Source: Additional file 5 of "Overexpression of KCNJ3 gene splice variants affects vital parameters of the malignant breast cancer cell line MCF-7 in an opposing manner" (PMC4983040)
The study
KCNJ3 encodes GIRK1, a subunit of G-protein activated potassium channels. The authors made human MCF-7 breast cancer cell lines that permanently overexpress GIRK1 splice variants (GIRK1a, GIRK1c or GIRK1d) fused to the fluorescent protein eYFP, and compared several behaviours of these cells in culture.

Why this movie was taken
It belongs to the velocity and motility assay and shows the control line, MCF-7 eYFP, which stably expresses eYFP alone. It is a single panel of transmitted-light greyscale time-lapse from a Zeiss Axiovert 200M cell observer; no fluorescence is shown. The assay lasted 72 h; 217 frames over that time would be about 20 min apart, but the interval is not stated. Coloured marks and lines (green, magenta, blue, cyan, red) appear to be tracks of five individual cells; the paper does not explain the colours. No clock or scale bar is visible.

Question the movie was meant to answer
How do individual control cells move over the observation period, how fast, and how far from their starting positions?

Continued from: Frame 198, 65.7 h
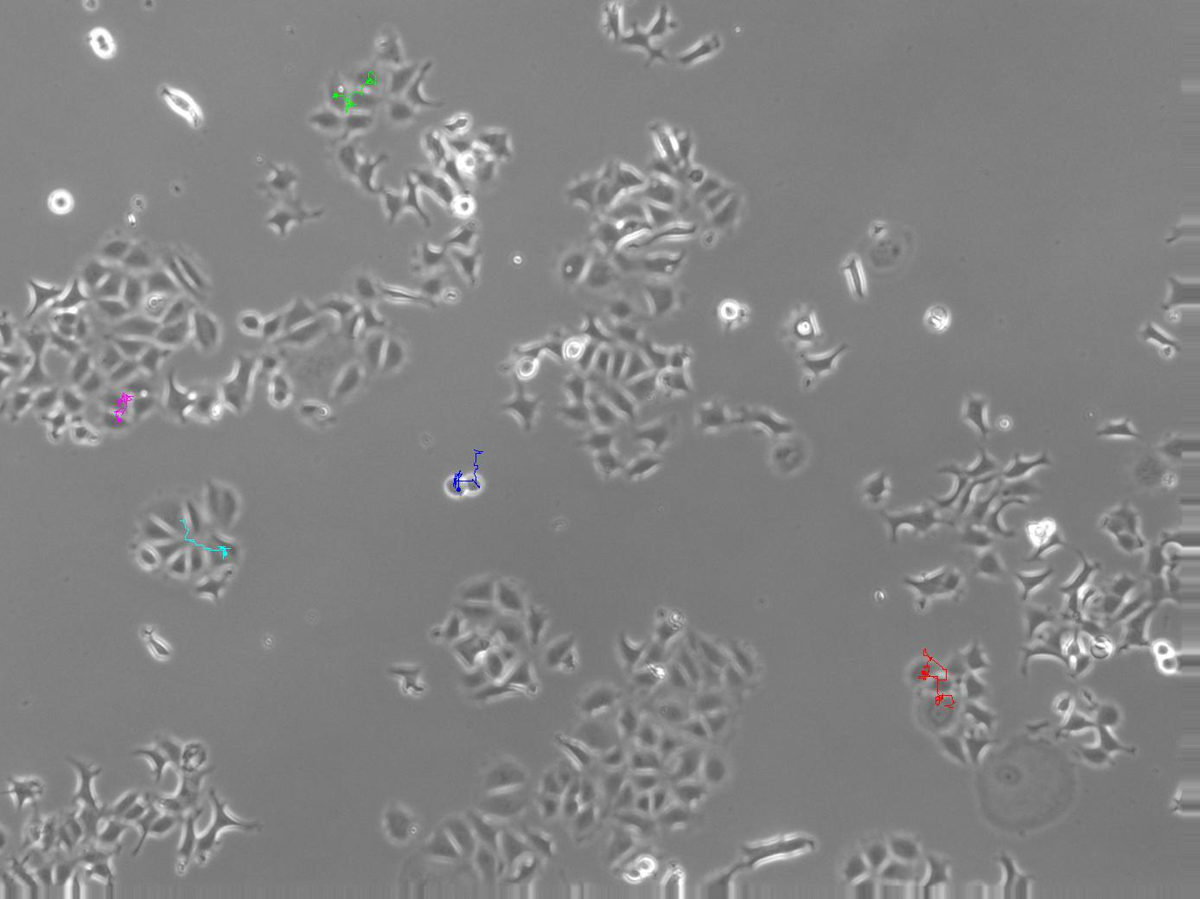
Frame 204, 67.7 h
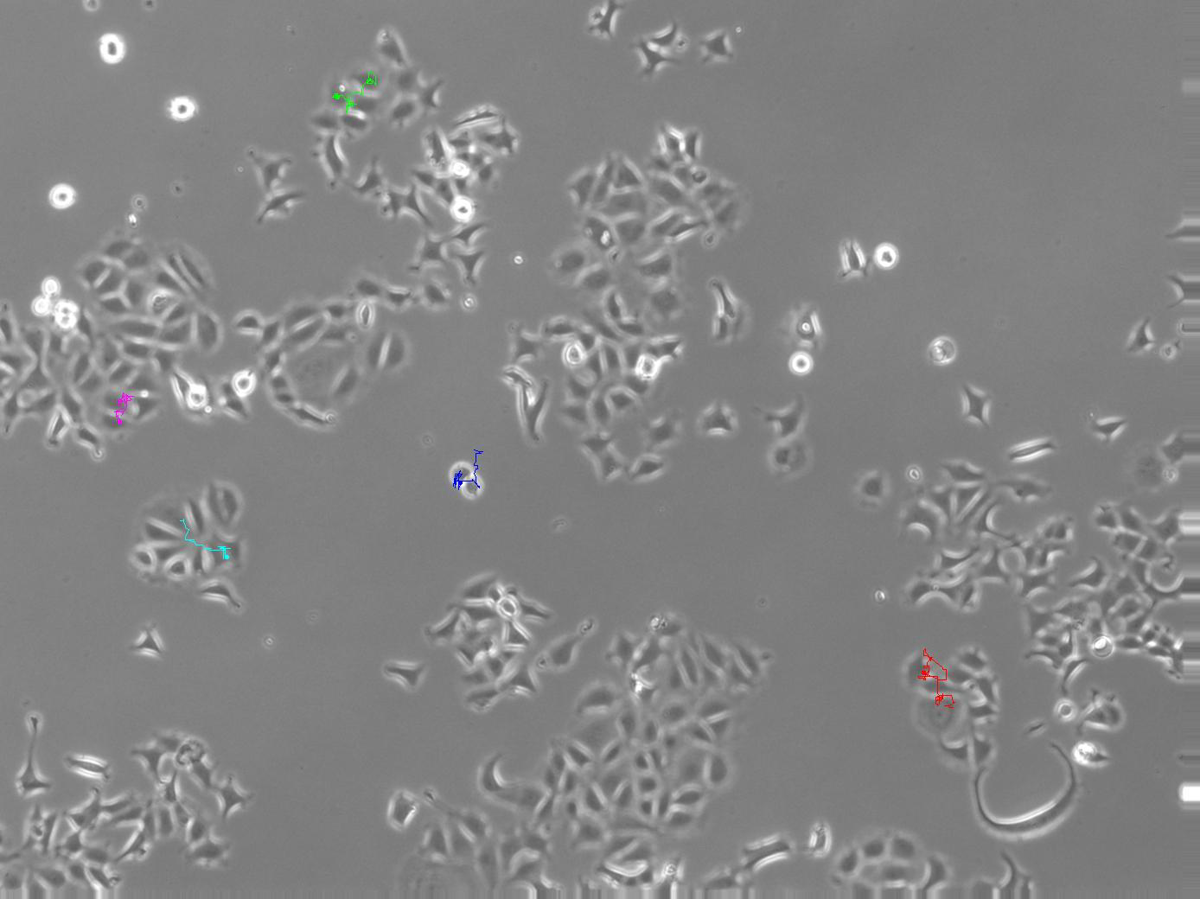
The giant flat cell beside the red track again loses its spread state abruptly, probably because adhesions along one edge fail under actomyosin tension. At 66.7 h it is still a broad disc, but its margin already bows inward on one side; by 67.0 h a thick crescent has gathered within its faint outline, and by 67.3 h the disc is gone and only an arc remains, apparently held at its two ends. This repeats the collapse seen around 48 h, after which the cell spread again, so a recurring adhesion failure is likelier than premitotic retraction or a single injury. A broad, granular cell higher up likewise gives way to a round body by 67.0 h.

Elsewhere, daughters re-adhere: the round cell left of the central island becomes a doublet by 66.3 h, then parallel spindles. The bright mass in the right-hand island flattens, helping to close its gaps. Round bodies collect at the uppermost left island from 66.7 h, by rounding or arrival. The tracked cells barely travel, and the blue doublet stays unspread.

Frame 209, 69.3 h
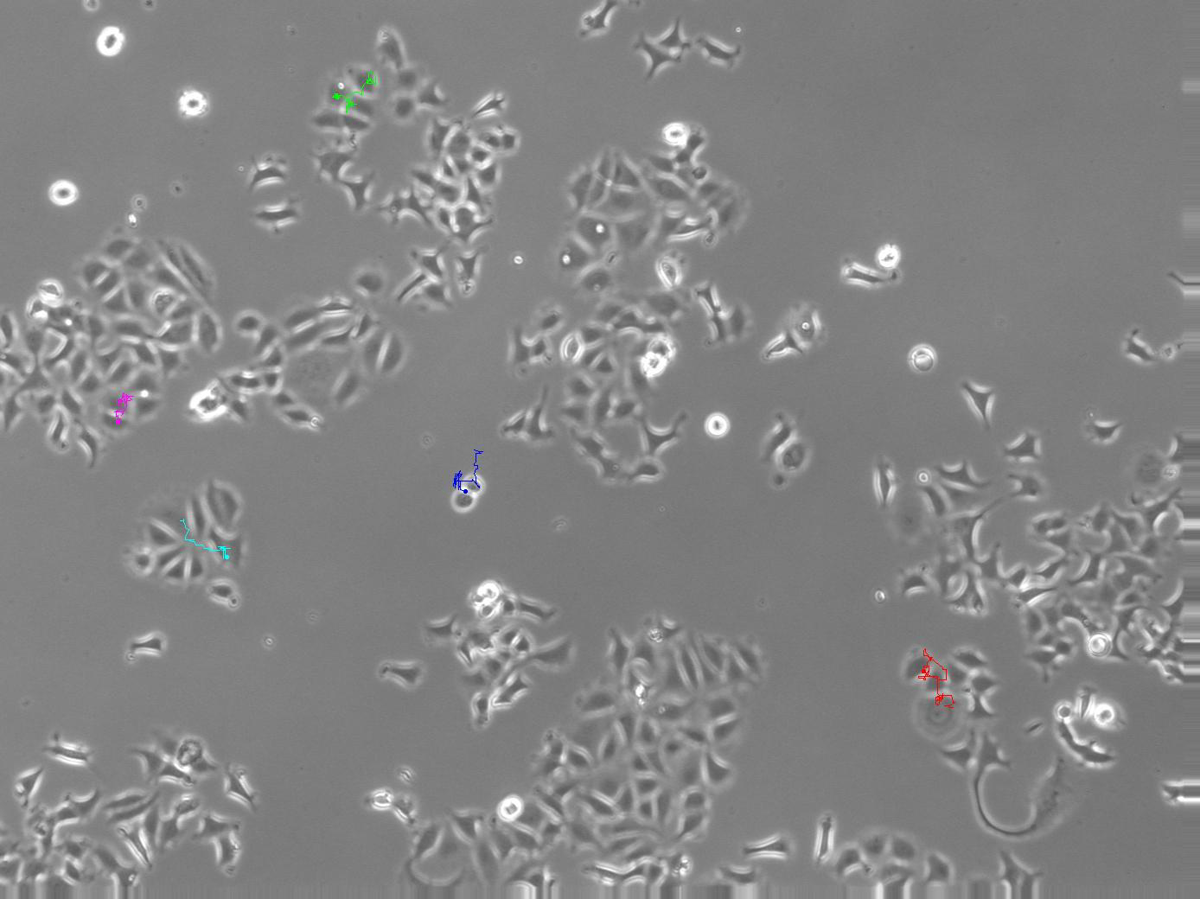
The giant flat cell survives its collapse and is regaining grip: one end of its arc fans out into a broad, granular body from 68.3 h while the other stays a drawn-out tail. This fits renewed actin-driven spreading on one side, with the tail still anchored, and makes premitotic retraction or lethal injury less likely at 67.7 h.

The culture otherwise keeps dividing. Right of the central island, an angular loner pulls in its arms by 68.7 h and is round by 69.3 h, barely shifting, as expected when mitotic retraction happens in place. Its round neighbour lengthens at 68.7 h and is a flat spindle by 69.3 h, so re-adhesion takes about 40 min, though cleavage is not resolved. At the lower edge, another round cell is a doublet by 68.7 h.

The parallel spindles left of the central island separate by 68.7 h, probably as traction beats their junctions. Round cells on the uppermost left island mostly flatten into it. The tracked cells scarcely travel; the blue doublet turns but remains unspread.

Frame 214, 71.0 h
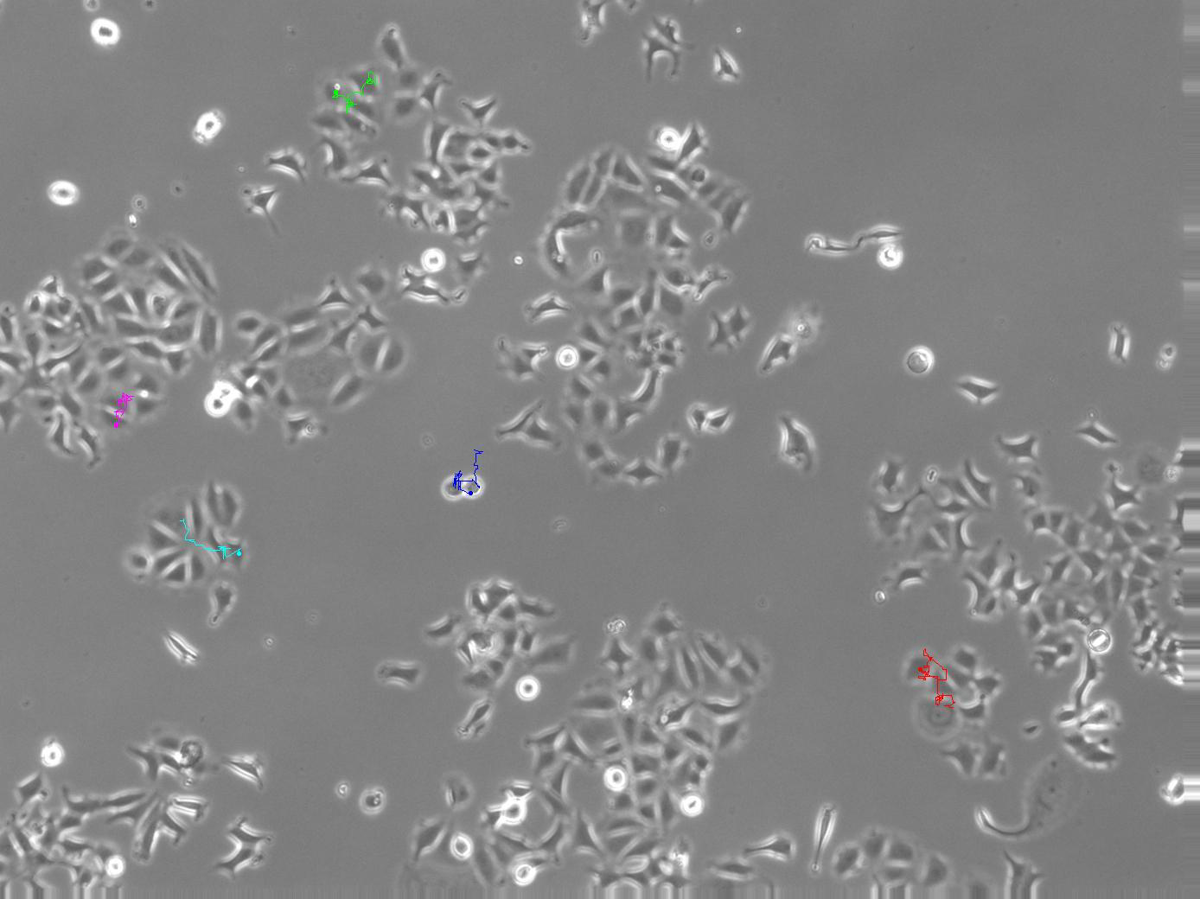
The giant flat cell now releases its rear: the drawn-out tail still reaches toward the red group at 70.7 h, but is shorter and ends free by 71.0 h, while the granular body opposite stays broad. Trailing adhesions have probably failed under actomyosin tension, completing the switch from an anchored arc to a cell gripping at one side.

The loner that rounded right of the central island proves mitotic. It is dumbbell-shaped at 70.0 h and its daughters put out arms by 70.7 h, so cleavage and re-adhesion take under an hour. In the lower central island, another round cell cleaves around 70.3 h and flattens, while two more are round by 71.0 h. Between the two lower groups, a cell rounds by 70.0 h and holds that shape.

The loop below the central island opens on one side, probably from traction. The cyan mark steps outward at 70.0 h, but the cell's outer edge does not advance with it, so this is probably mark placement rather than crawling. The blue doublet turns but stays unspread about 39 h after cleaving, and the other tracked cells scarcely move.

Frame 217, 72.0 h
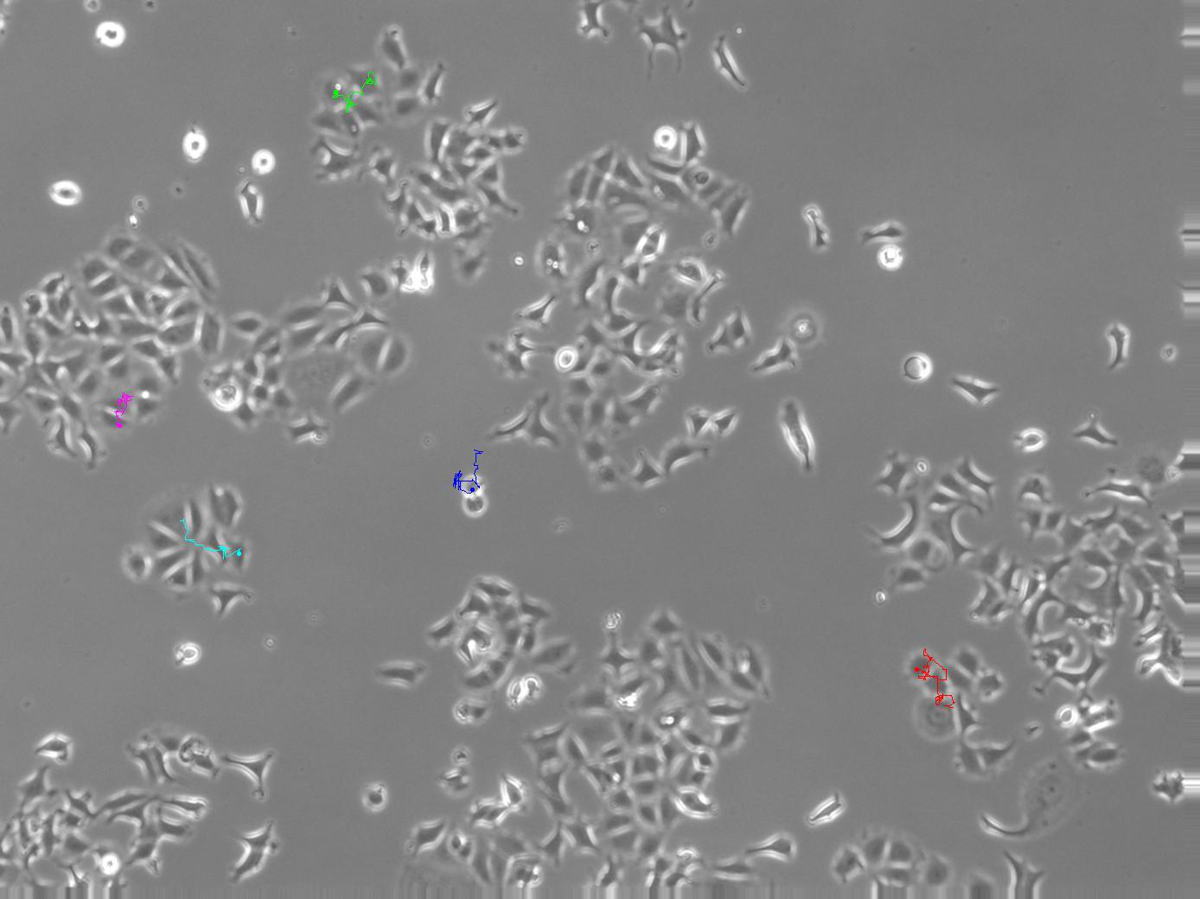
The culture ends still dividing, and mitosis and junction failure again change it more than sustained crawling. Between the green group and the island to its lower left, a round cell is a doublet by 71.3 h as the spread cell beneath it rounds; the first pair flattens by 71.7 h, and the second cell appears cleaved by 72.0 h. In the lower central islands, several round cells respread. Elsewhere, a triangular loner near the green group and a spindle left of the right-hand island round by 72.0 h, probably entering mitosis.

The thin bridge between two upper-right cells snaps by 71.3 h and both recoil into short bodies, consistent with stored actomyosin tension. The giant cell holds its broad body and tail.

The blue doublet swivels without spreading, about 40 h after cleaving, so it is probably nonadherent. All five tracks end within roughly two cell lengths of their origins, from under one for the magenta track to about one and a half for the cyan: weak net migration, with path length inflated by division, mark placement and passive shifts.

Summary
MCF-7 cells combine proliferation with weak, adhesion-limited motility. Actin protrusion and actomyosin contraction probably pull against integrin grip and cell-cell junctions, so most cells reshape without travelling far. At 0 h, single cells and small islands were sparse. Loosened junctions let some cells scatter by 19.7 h. Repeated division expanded the culture, raising the covered share of the field from about 10% to 37% by 72 h. Cells typically rounded, cleaved and respread within about two hours, with clustered divisions around 46-55 h. Some cleaved pairs closed into one outline for hours; in other work mitotic MCF-7 cells grip matrix poorly but neighbours strongly [PMC10104879]. Daughters mostly rejoined neighbours, although some rounded cells drifted.

Islands also opened where traction seemed to exceed junction strength, as in the right-hand island at 64.7-65.7 h and the bridge that snapped by 71.3 h. All five tracked cells divided: green at 9.0 h, red at about 23 h, blue at 31.7 h, magenta at 33.0 h and cyan at 53.0 h, although cyan daughters were not resolved afterwards. The blue doublet never fully respread. At 72 h, division was still under way and substrate remained open.

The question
The movie answers this partly. It shows how and how far the tracked cells moved, but not their speed in physical units, because scale and frame interval are missing. All five tracks end within about two cell lengths of their origins at 72 h. The cyan track goes farthest, with most of its displacement complete by 34.0 h, and its last outward step at 70.0 h is probably mark placement; the magenta track shuffles around its start. Paths fold back (compare 34.0, 52.7, 65.7 and 72.0 h), so path length exceeds net displacement. Division, choice of daughter and mark placement inflate the apparent migration. Untracked cells could go farther, but the longest quick move, past the blue doublet to the cyan island at 53.3-55.3 h, was made compact or round and was probably drift. In the companion GIRK1a movie, the five tracks span about twice the distance on a field of the same pixel size; five cells from each line, with scale and selection unknown, cannot establish an effect.

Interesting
1. The blue-tracked doublet stayed refractile from 32 to 72 h, turning without fully spreading. It may have failed to re-adhere or lost viability after a clear cleavage. The persistence is clear, the cause uncertain. Viability and caspase dyes, a DNA label and paxillin imaging would separate these.

2. The green family kept time. One cell cleaved at 9.0 h, its two daughters at 29.3 and 30.0 h, and their progeny at about 52.3-54.0 h. Sisters may inherit cell-cycle timing, as in other human cancer lineages [PMC7018508]. My confidence is moderate, since this is one family and a shared local cue is possible. FUCCI imaging with lineage tracking could compare sisters with unrelated neighbours.

3. The giant flat cell near the red track repeatedly collapsed from disc to arc, at about 36, 48 and 67 h, starting from an indentation at one margin; it regained a disc twice and ended as a broad body with a shortening tail. This could be cycles of adhesion failure and respreading, perhaps in a polyploid or senescent cell. The shape changes are clear; the mechanism is a guess, and neighbours touching the margin could trigger them. Membrane, actin and DNA labels, with traction microscopy and senescence staining, would test this.

